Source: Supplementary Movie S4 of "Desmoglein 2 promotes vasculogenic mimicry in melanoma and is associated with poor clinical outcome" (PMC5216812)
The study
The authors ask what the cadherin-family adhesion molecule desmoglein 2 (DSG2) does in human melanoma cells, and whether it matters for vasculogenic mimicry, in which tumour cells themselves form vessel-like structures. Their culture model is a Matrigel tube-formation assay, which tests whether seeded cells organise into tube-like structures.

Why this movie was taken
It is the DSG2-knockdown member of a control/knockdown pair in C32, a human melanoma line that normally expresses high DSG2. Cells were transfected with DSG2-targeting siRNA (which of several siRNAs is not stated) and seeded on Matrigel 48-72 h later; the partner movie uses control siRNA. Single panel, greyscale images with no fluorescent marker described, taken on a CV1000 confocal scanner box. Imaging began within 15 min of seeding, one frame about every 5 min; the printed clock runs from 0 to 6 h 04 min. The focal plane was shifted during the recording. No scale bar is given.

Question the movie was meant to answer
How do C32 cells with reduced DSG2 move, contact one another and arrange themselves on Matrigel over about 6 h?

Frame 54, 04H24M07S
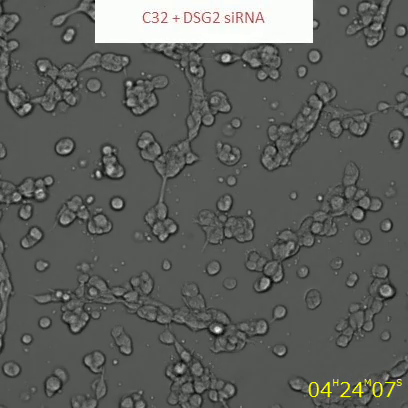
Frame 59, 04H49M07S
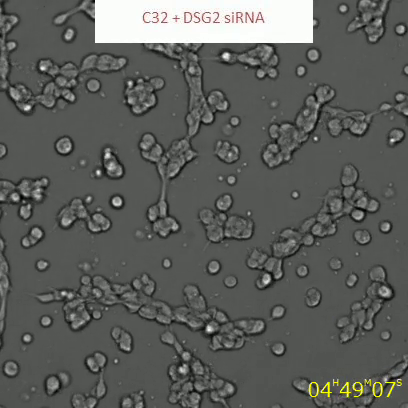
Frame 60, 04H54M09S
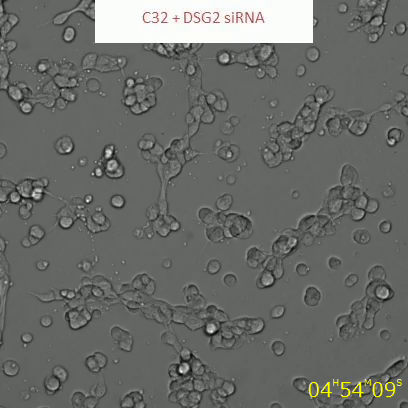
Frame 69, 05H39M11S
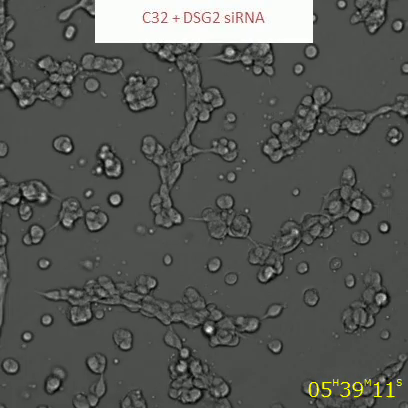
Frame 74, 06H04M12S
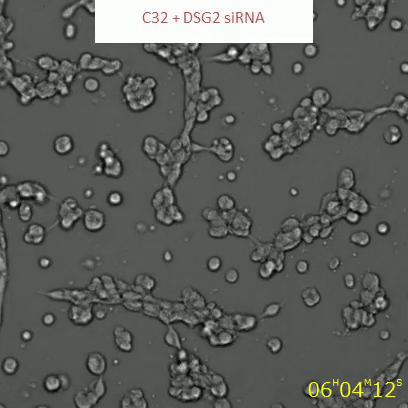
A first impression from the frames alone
A rounded group becomes protrusive late and reaches out on two sides; one process stays and the other is lost. Seen: in the close-up this group is smooth and unlinked on its right side at 05:09. It has a short stub by 05:19 and a thread reaching the cord by 05:29. Earlier notes record a second process toward the central knot from about 05:24, lost by 05:54. The surviving thread remains to 06:04 as the facing cell becomes pointed. Inference: a firm contact on one side may stabilise polarity there and favour withdrawal of the other process, a local competition. It also shows that a rounded group is not permanently inactive after five hours, so the low network formation may partly be delay.

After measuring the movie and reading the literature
One cell-group thread attaches; a second disappears
Five hours into the film one cluster of DSG2-knockdown melanoma cells puts out two thin threads on opposite sides; the one that reaches its neighbour stays and the one that visibly falls just short vanishes, but with a single example nothing shows that one caused the other.

What is seen is one event in one cluster; its cause is untested. In C32 cells treated with DSG2 siRNA, a small cluster lies between a central knot and a diagonal cord. Its right flank is smooth at 05:09. A stub appears at 05:14, lengthens at 05:19, spans the gap by 05:24-05:29 and stays to 06:04. On the left a long process is clearest at 05:29-05:44, loses its outer half in one five-minute step and its base in the next. Outer contrast falls from 19.7 to 4.4, while a bead and most other threads hold. Other features fade slowly, so defocus contributes to the late frames, and a local change of height cannot be excluded. Withdrawal or breakage is more likely than defocus alone.

The first description needs correcting. The cluster did not wake up late: it was spread at 01:49, carried a lower-left process for over two hours from 02:49, and had short filopodia on its left long before 05:09. What is late is one process on one flank. This cluster therefore says little about whether poor network formation is partly delay; delay across the field was not measured.

Local competition is not supported. The threads seem to come from different lobes, probably different cells (inferred from outlines). The left process kept growing for 15-20 minutes after the right arrived, and the older process was lost before the right one bridged. In two of three groups with paired processes both stayed, but all four of those ended attached, so they test competition only weakly. In one of them a second process seems to have been kept, and joined its neighbour, after the first had spanned.

My own preferred account, independent turnover perhaps helped by attachment, is also unproven. Seven of seven visibly attached processes stayed; two of four unattached ones were lost. That is hand-picked and not significant (p = 0.11), and an unattached control spike lasted to the end of the film.

The source paper reports loose clusters, fragmented networks and weaker adhesion after knockdown, and states that the focal plane moves; it does not describe process fate. Competing and contact-stabilised filopodia are known in other cells, and endothelial cells on Matrigel still make contacts at these hours. This is a small, ordinary case. Z-stacks every 30 s with a membrane marker, scoring paired against single processes in many clusters, would decide it.

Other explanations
(a) Local competition: right contact favours left withdrawal (about 0.12). For: loss follows contact by about 25 min. Against: n = 1, apparently different cells, left grows after right contact, earlier loss precedes right contact, a second process kept and joined in another group.
(b) Left process left the focal plane or sank (about 0.15). For: focus moves at frame 71, other features fade slowly, faint specks remain at the former tip in 71-73. Against: bead and most threads hold at that step; loss runs tip to base.
(c) Traction by the right thread breaks or peels the left process (about 0.12). For: group centroid moves about 3 px towards the cord over frames 60-74; specks would suit breakage. Against: shift is steady, begins before contact, no step at 70-71.
(d) Left process touched the knot and was repelled or broke (about 0.06): tip within a few pixels of the knot; cannot be tested here.

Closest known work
Nearest: PMC7862658 (opened passages): Drosophila myotube clusters form numerous competing filopodia; loss of one adhesion may let a competing protrusion win. Same: competition in a cell group. Differs: free-edge adhesions outlive contact-edge ones, the opposite sign.
PMC3788765 (opened passages): hippocampal dendritic filopodia protrude, touch, mostly hold at least 1 h, then detach and retract; ZO-1 stabilises contacts. Same: turnover and contact. Differs: neurons, no opposite pairs.
PMC3911915 (opened abstract): a neurite grows while sisters of the same neuron withdraw. Differs: within one cell, a model.
PMC12074657 (opened passages): endothelial cells on Matrigel form new contacts during roughly hours 1-7. Differs: cell type.
PMC8254274 (opened passages): C32 cells with CD36 knockdown scored at 6 h; no process dynamics in passages read.
Left as new: only one example in DSG2-knockdown melanoma cells.

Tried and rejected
Fixed-path ridge scores failed as the group drifted; replaced by a local search with an empty-background null and visible threads as positive controls. The lower-left search picks up the cell edge late, and the knot-edge and group-extent masks merge with the process, so neither is used for dating. A lone cell's free tip was too weak to serve as a control. Rejected: whole-field defocus as sole cause of the left loss. Re-checked for this version: whether the (70,205) group is a fair counterexample; it is only a weak one. Full census not made.

